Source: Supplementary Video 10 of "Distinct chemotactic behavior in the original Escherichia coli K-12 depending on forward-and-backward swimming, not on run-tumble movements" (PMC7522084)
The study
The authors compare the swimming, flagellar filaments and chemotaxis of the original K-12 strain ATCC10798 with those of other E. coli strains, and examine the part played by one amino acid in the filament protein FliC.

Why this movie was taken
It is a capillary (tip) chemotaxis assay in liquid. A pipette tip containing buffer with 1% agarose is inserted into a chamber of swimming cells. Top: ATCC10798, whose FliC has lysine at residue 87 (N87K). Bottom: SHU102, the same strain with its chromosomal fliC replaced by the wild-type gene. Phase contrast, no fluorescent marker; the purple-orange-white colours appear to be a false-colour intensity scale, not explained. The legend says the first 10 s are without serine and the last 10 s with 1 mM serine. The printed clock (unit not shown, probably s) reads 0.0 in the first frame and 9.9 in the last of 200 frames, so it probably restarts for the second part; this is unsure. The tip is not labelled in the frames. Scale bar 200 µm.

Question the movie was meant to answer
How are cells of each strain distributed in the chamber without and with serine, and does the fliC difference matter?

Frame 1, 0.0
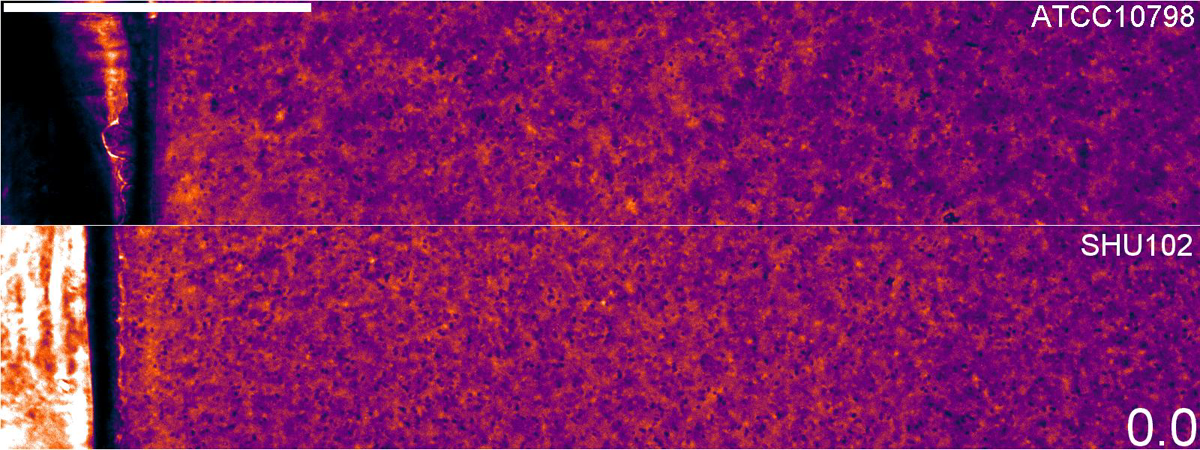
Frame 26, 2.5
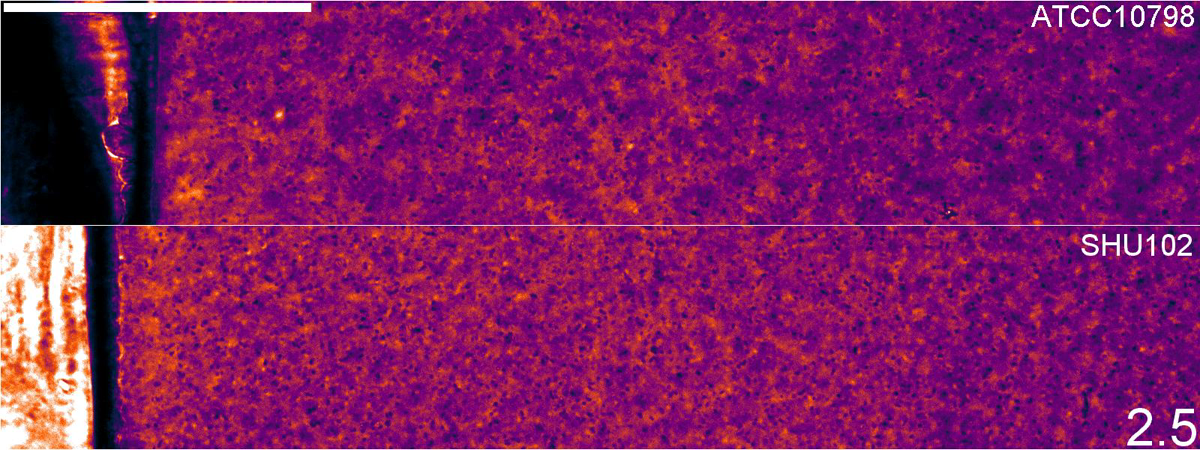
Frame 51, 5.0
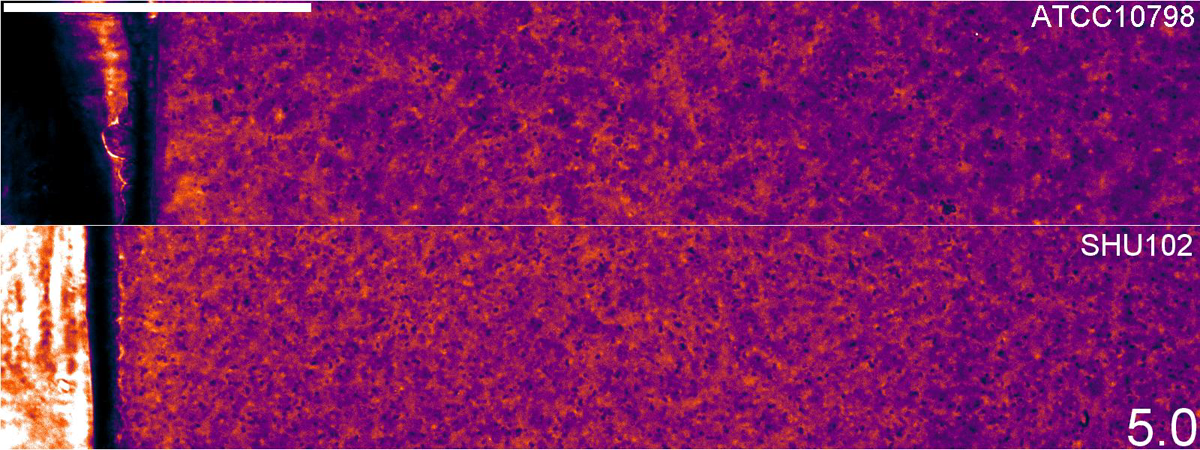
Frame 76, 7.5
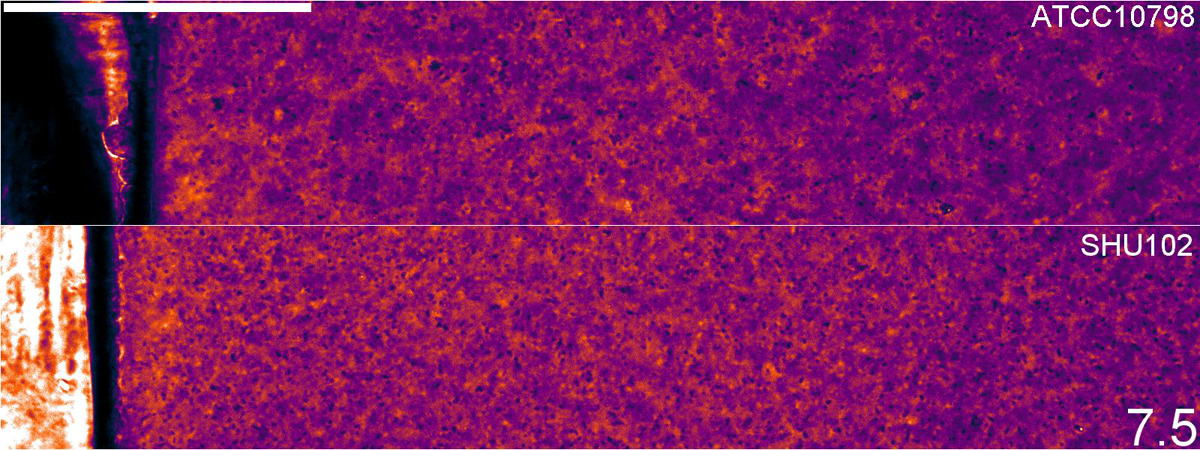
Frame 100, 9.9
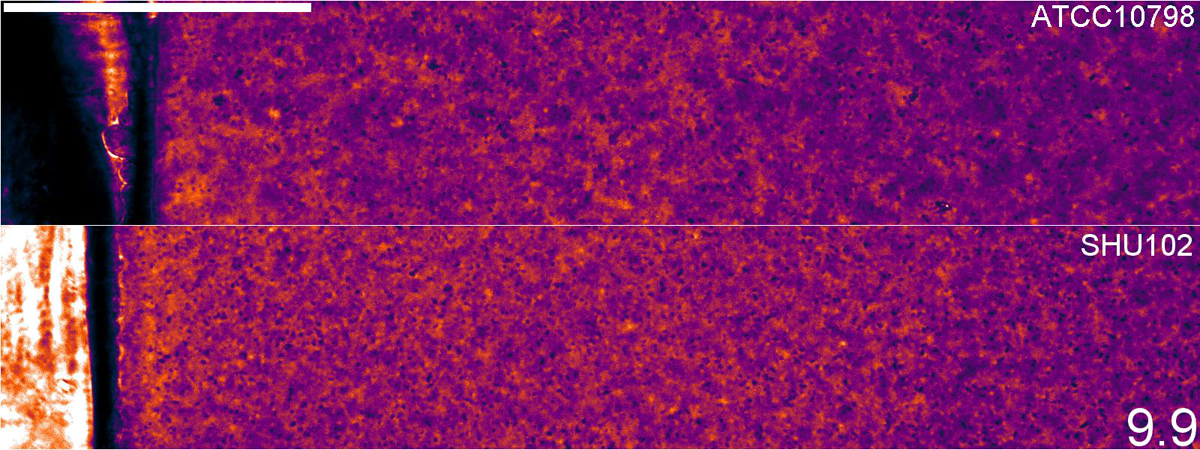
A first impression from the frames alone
ATCC10798 appears enriched toward serine although most visible cells hardly travel. In both recordings most ATCC10798 specks creep only 1–2 µm in half a second, with few straight tracks, while SHU102 specks are replaced within about 0.4 s (measurements in the notes). Yet with serine, in-focus ATCC10798 specks near the presumed tip are about a third commoner than in the baseline, with little change far away. The same strain swims in the study's free-liquid movie. Either a motile minority gathered before filming, the cells slowed in this dense chamber (for example through low oxygen or culture state), or 180° reversals hide net movement. Reversing cells could still climb if serine changes the interval between reversals, so tumbling would not be essential; this part is inference. If it holds, N87K alters how cells move much more than whether they respond.

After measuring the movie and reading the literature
Bacteria near serine mostly jiggle when filmed
In the two recordings used to show that the curly-flagellum E. coli strain gathers at serine, most of the moving image signal (about 70 to 95%, depending on the fit) comes from cells that jiggle rather than swim, and that strain was filmed after 20 minutes while its comparison strain was filmed after 5.

What cannot be tested comes first: there is one field per strain and condition, no time course, no paralysed-flagella control and no age-matched partner strain. So the cause of what follows is inferred.

The movie compares two E. coli strains differing in one flagellin residue, each beside a tip without or with serine. The first reader saw that the curly-flagellum strain ATCC10798 seems to gather at serine although its cells hardly travel. Both halves hold in the pixels.

Motion. SHU102 texture is renewed in 0.3-0.4 s, as for swimmers at 14-18 um/s, whereas about half of the ATCC10798 texture survives 0.5 s. In 10 of 10 windows from 2 of 2 ATCC10798 recordings, swimmers at the strain's published speed make up 1-11% of the signal; a better fit with free speed gives 18-27% slow swimmers overall. Motion is slightly more persistent than diffusion, so some weak swimming is likely. In Video 1 the strain moves about 5.5 um in 0.5 s, 7 of 8 tracks clearly swimming, against 0.95 um here.

Gathering. Locally normalised specks rise about 1.5-1.7 times more near the tip than far from it with serine. Relative contrast hardly rises toward the ATCC10798 tip, so the brightness gradient may be partly optical. Fast specks do not head for the tip more with serine than without.

Explanation. Ordinary reversals do not hide fast swimming: simulated reversers at one or even five per second decorrelate far faster than the data; only about twenty per second comes close. The supplement supplies an overlooked fact: ATCC10798 was imaged at 20 min and SHU102 at 5 min, in a chamber about 1 mm thick. My preferred reading, at about 60%, is that most of these cells had lost or nearly lost propulsion, or were poorly motile from the start, and that the profile was formed earlier, by few cells, or partly by flow or optics. Oxygen shortage is possible but untested.

Against the paper. It reports gathering and concludes that N87K has no significant influence on it. In the passages I read it gives no motion in the assay, and strain is confounded with waiting time. The first reader's closing claim, that N87K changes how cells move more than whether they respond, may be right from the paper's other data, but this slow motion cannot be credited to N87K. Whether reversing cells climb serine without tumbling is left open by this movie.

This is a caution about one supplementary assay, not new biology.

Correction of a count in this report: four other movies were opened, so the repeat count is 0 of 4.

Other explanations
(a) Fast cells hidden by 180-degree reversals: unlikely (3%). All-motile simulations at 13 um/s keep correlation 0.29 (1.1 reversals/s) or 0.54 (5/s) at q 0.54 after 0.5 s; data 0.83-0.88. About 20/s gave 0.80, near the data, but the paper reports 1.15/s.
(b) Out-of-focus blur explains it all: 10%. SHU102 decorrelates at every q; ATCC10798 is slow at high q too. The objective is not stated in the passages I read and may have differed by strain; blur could still hide swimmers.
(c) A motile minority did the gathering: compatible with the best explanation. Specks moving over 4 um in 0.5 s are 1.8% (98 of 5443) without and 2.9% (428 of 14991) with serine near the tip. Direction does not favour a serine response: toward the tip 53% near, 75% (of 110) mid-field with serine, but 69-71% without serine.
(d) Enrichment substantially optical: 35%. The tips look different, and ATCC10798 contrast/mean rises only from 0.115 to 0.125 toward the tip, against 0.129-0.137 to 0.18-0.19 in SHU102. Normalised counts still rise.
(e) Bulk flow: image drift 0.3-0.9 um/s mostly along the tip edge, -0.06 to -0.44 um/s toward it with serine; -0.12 to -0.37 without. Similar with and without serine, so it would not by itself explain the difference; not excluded.
(f) N87K itself slows cells about tenfold: contradicted by Video 1 and the supplement's 13.2 um/s.
(g) Serine-driven clumping: shown by the paper at 10 mM; cannot explain slow single specks without serine. I did not count clumps.

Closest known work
Nearest, opened in passages: PMC7522084 (source). Same recordings and gathering; it does not measure motion in the assay. What is left as new is only that measurement and the strain/waiting-time confound.
PMC6457493 (opened in passages): mixed swimmers and non-swimmers analysed by Fourier correlation, with stirred diffusion of non-swimmers; bull sperm, no chemotaxis.
PMC5056481 (opened in passages): E. coli autoaggregation requires fliC and motA and involves Tsr; 10 mM serine reduces it, opposite in direction to Supp. Fig. 5d; other strains.
PMC6877613 and PMC4640873 (abstracts only): chemotaxis at high density; Vibrio forward/backward intervals.
Seven of ten searches used; the oxygen searches found no direct match, which is not evidence of absence.

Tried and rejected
Intensity as a cell count (false colour, different tips). Absolute-threshold counts (rise everywhere with overall contrast). A first serine fit of 'all motile at 1-2 um/s' (up to alpha 1.00) came from sideways drift and fell to 12-48% after drift correction. Video 1 scales in checks were wrong and were replaced in a check. The count bin under the label was excluded. The mixture fit on simulated 0, 20, 50 and 100% swimmers returned 1, 23, 41 and 81%, so it underestimates high fractions by up to a fifth; and fast-reversing swimmers can mimic a low fraction (31% at 5/s, 20% at 20/s), so the raw decay curves, not alpha alone, exclude rival (a).

